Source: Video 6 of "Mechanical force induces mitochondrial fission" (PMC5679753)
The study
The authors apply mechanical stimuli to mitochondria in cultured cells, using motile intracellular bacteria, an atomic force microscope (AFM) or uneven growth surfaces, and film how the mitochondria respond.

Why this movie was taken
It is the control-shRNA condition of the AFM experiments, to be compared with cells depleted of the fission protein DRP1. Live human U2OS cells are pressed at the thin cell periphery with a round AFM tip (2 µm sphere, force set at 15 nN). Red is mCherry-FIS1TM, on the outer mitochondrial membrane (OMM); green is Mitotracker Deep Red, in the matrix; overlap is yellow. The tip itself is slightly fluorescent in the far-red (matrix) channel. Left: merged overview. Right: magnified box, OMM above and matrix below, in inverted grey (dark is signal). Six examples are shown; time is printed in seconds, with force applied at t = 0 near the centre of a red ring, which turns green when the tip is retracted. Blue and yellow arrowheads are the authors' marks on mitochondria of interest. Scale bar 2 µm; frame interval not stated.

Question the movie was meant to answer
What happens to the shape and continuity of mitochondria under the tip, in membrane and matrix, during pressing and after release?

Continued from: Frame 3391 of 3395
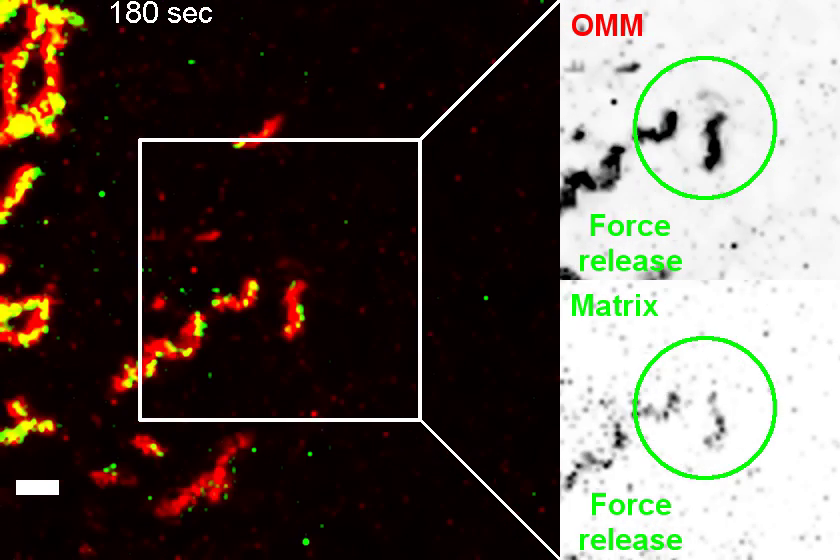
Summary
Mitochondria are mobile tubules, normally remodelled by fission and fusion. I followed Examples 4–6, in which a tip pressed one tubule in each control U2OS cell, and checked Examples 1–3 for the same sequence.

- Example 4: the outer membrane necked by 10 s, was still faintly bridged at 60 s and parted by 70 s. The fragment moved off at about 0.35 µm/s between 130 and 140 s, under load, and was still separate at 260 s, at least 100 s after unloading.
- Example 5: the membrane thinned at 0 s and lost its bridge by 30 s. The pieces lay up to about 2.4 µm apart, touched at about 180 s, then showed a narrow gap at 190–200 s.
- Example 6: the tubule was thin but continuous at 10 s and parted by 20 s. The pieces stayed apart at 180 s, about 100 s after release.
- Examples 1–3: the pressed tubule thinned from 0 s and parted by about 50, 100 and 50 s, and stayed parted to the end.

Each tubule narrowed before dividing. Squeezing probably makes a thin site that the fission machinery, known from other work to include DRP1, can cut. Both sides kept matrix label after the cut in Examples 4–6, which argues against gross rupture. Neighbouring strands also separated outside the pressed zones.

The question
Under the tip, tubules thin locally over about 1–3 µm (frames 2011, 2511, 3203), then lose outer membrane continuity (2215, 2767, 3391). The separation outlasts release (2299–2323, 2835–2863, 3391), despite one brief contact. The movie answers the shape and outer membrane parts clearly. Matrix is harder to read in Examples 4–6, because the label was patchy before pressing and tip glow covered the site. Example 1 shows it best: at 0–30 s the outer membrane runs unbroken through the thin stretch while matrix signal there is faint or missing over up to about 1.5 µm, so the matrix thins or empties before the outer membrane parts. Independent movement makes lasting division much more likely than flattening, but very thin tethers could be missed. This movie cannot show that DRP1 makes the cut. In the companion DRP1-depleted recordings (Video 7), pressed tubules also thin, yet I saw none clearly part during about 300 s of load, which supports a need for DRP1. These frames include no unpressed control.

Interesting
1. Matrix signal in Example 6's free end nearly doubled as pressing began (frame 3203) and fell by about 70% within 20 s of the tip leaving. This could be tip light, or matrix reversibly squeezed into the end. I am fairly sure of the timing but not of the cause. A matrix protein in a channel free of tip emission would separate them.

2. Severed ends in Example 5 met at about 180 s but did not clearly stay joined (frame 2863). This could be simple contact, transient fusion or fusion inhibited after stress. I am fairly sure they met, but unsure whether they fused, because the final gap is only about half a micrometre. Photoactivating matrix in one piece, with and without mitofusins or OPA1, would show whether contents mix.

3. Example 6's parent developed a second break near the edge of the former pressing zone at 170–180 s (frame 3391). Damage or tension might prime later fission nearby. Confidence is low, as it spans two time points and spontaneous separations occur. Longer recordings of DRP1 and membrane potential, with sham-pressed controls, would test it.

